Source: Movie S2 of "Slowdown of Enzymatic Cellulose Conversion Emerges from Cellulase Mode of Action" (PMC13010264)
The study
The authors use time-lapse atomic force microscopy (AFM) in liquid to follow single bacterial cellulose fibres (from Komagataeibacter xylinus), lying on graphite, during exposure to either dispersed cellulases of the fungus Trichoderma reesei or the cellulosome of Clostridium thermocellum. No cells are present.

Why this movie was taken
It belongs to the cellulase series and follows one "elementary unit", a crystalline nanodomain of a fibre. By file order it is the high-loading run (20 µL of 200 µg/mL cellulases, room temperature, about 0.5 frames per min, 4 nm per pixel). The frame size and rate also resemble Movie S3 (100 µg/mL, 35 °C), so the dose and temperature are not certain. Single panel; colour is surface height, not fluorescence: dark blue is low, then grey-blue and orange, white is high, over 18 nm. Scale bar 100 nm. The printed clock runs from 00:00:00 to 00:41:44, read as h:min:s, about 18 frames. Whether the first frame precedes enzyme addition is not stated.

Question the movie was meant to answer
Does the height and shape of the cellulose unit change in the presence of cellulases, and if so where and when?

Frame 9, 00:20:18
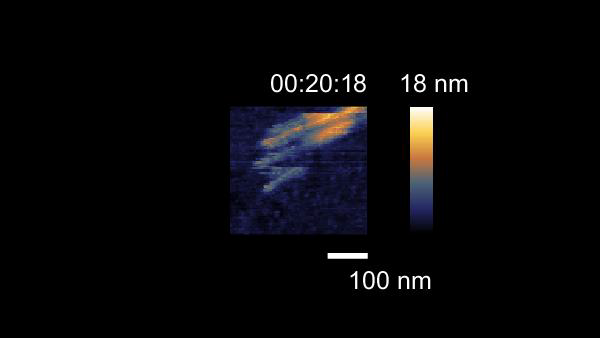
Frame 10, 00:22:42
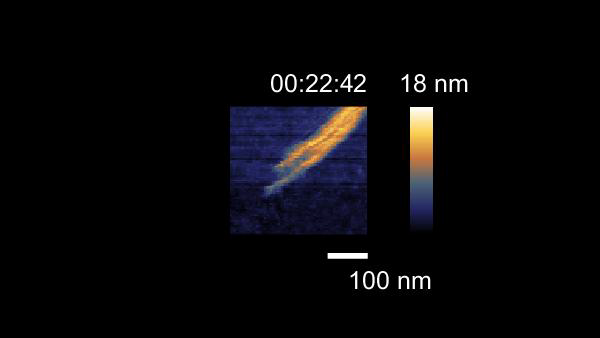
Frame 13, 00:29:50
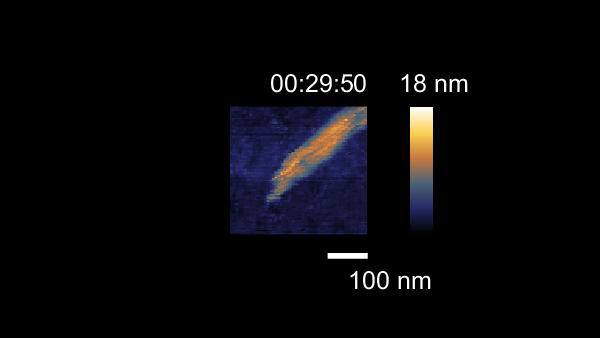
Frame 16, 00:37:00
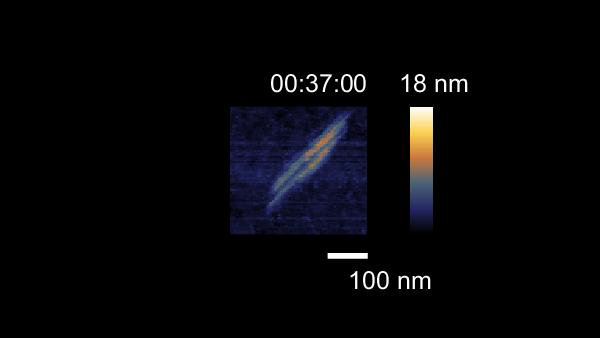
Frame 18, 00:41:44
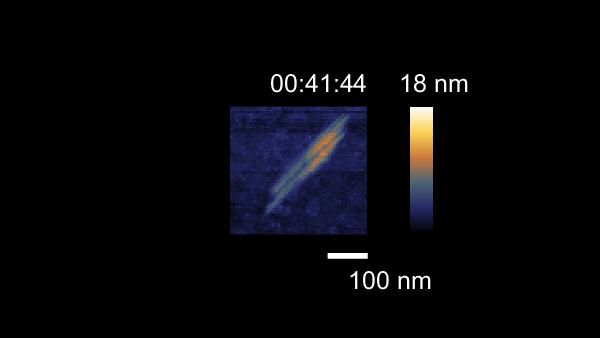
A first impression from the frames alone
Opposite overhangs form at different times, so the stagger is not a simple simultaneous erosion. Frames: the older-end overhang is already about 50 nm at 00:22:42, some 12 min before the other end is exposed. At 00:34:37 the newly freed end already has two unequal prongs, and the shorter one recedes by frame 16. By eye the offset there grows from roughly 25 to 45 nm, close to the limit of the 4 nm sampling and tip shape. The sub-bundles finish with similar lengths. Inference: built-in stagger or sliding could set the first offset, followed by strand-selective loss at the new end. Opposite chain polarity remains possible but is not needed.

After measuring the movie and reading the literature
Two cellulose strands left staggered at both ends
In this one movie, fungal cellulases reduce a cellulose fibre to two side-by-side strands of nearly equal length, shifted about 40 nm at one end and 20-30 nm at the other; the first stagger was seen earlier, but the second end lay at or beyond the image edge until then, so the order in which the two formed is not established.

What decides the finding could not be tested. The second end of the unit was at or beyond the image border until frame 14, there is no enzyme-free scan, and strand polarity was not labelled. The claim that the two overhangs formed at different times is therefore open; what is seen is that they became visible at different times.

The stagger itself is real in this one unit. Height maps recovered from the colour bar show two parallel strands in frames 15-18, about 20-25 nm apart. The lower strand leads by about 40 nm at the older end. At the other end the upper strand leads in 509 of 512 frame-settings, by roughly 20-30 nm. The older overhang is present by frame 10 and does not grow steadily afterwards. The strands are nearly equal, the lower 8-30 nm longer depending on method.

The reported growth from 25 to 45 nm is not reproduced. Two lane schemes give a rise from about 20 to 29-33 nm, one gives none, and frame 16 alone spans -9 to +46 nm. The shorter prong does not recede by frame 16, but may have lost 11-14 nm by frame 18; end positions scatter as much.

Between frames 14 and 15 the unit shifts about 40 nm, turns about 6 degrees and loses height. Whole-field volume falls 48%, but material at the border inflates this: an interior window gives 28%, and the paper's curve for this run is smoother still (Fig. 5C). Material beside the shorter prong vanishes in this step, so strand-selective loss or detachment is likely there, with an imperfect registration.

The cause is inferred. Most likely, exposed and already offset fibrils were stripped one by one: native bundle ends look like this in Fig. S3, and two of four other movies show staggered strands in their first frame, by eye. None of the four shows the double overhang. Tip-driven sliding is a serious rival given the splayed frame 9. Antiparallel strands remain possible but no matching recession of both strands is resolved.

The paper prints this sequence as Fig. S15 and outlines the two staggered residues, discussing only thinning and stiffening. The same group had already shown fibrils of one fibre degraded in opposite directions, also without Cel6A (PMC8576811). What remains new is a single residual pair, a minor case of known behaviour. A wider field with both ends in view, after an enzyme-free scan, would separate the readings.

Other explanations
(1) Opposite fibril polarity, each strand ablated from its own reducing end (about 18%). FOR: published in this material (PMC8576811); the lower strand's upper-right end may have receded 11-14 nm by frame 18. AGAINST: no matching recession of the upper strand's lower-left end is resolved (-139, -125, -128, -130 nm, scatter as large as the effect), in about 7 min of view.
(2) Mechanical sliding or shear by the tip (about 17%). FOR: splayed frame 9, the 40 nm shift and 6 deg turn, and the older offset changing from 55 to 38 nm between frames 10 and 11. AGAINST: a rigid slide of equal strands gives equal overhangs, and about 40 against 20-30 nm needs a longer lower strand (measured 8-30 nm longer, so not excluded).
(3) Tip shape or tilt artefact (about 5%). AGAINST: the upper-right sign holds in 509 of 512 frame-settings, and the two ends are opposite. It does limit the size of that offset.

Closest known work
Nearest: PMC8576811 (opened), same group, T. reesei cellulases on bacterial cellulose by time-lapse AFM. Fibrils are each degraded unidirectionally, but different fibrils of one fibre in opposite directions, also with Cel7A + Cel7B without Cel6A; the authors infer parallel and antiparallel fibrils. Same: fibril-selective directional loss and much of the enzyme test the first reader proposed. Left as new: only a residual pair with opposite overhangs at its two ends, n = 1.
PMC9442579 (opened): whole-fibril ablation with rapid volume-loss steps, and termini with unwound fibrils; no paired overhangs in the passages read.
PMC13010264 (source, opened): Fig. S15 already outlines the two staggered residues.
PMC4828794 (not opened, abstract opening): CBH I peeling of microfibrils from pretreated biomass.

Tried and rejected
Growth of the upper-right offset from 25 to 45 nm: not reproduced, although 2 of 3 lane schemes rise by 9-12 nm and 1 does not. My earlier statement that no strand recedes in frames 15-18 is withdrawn: 11-14 nm at the shorter prong is possible, within scatter. My earlier 'volume halves' is narrowed: -48% includes material at the border, -28% in the interior, and Fig. 5C is smoother. A 12-min lag in formation: not measurable. Frame 15 narrow-lane older-end values: ignored because the lower strand breaks at threshold. Automatic strand extents in S5 were unreliable, so S5 is by eye only.

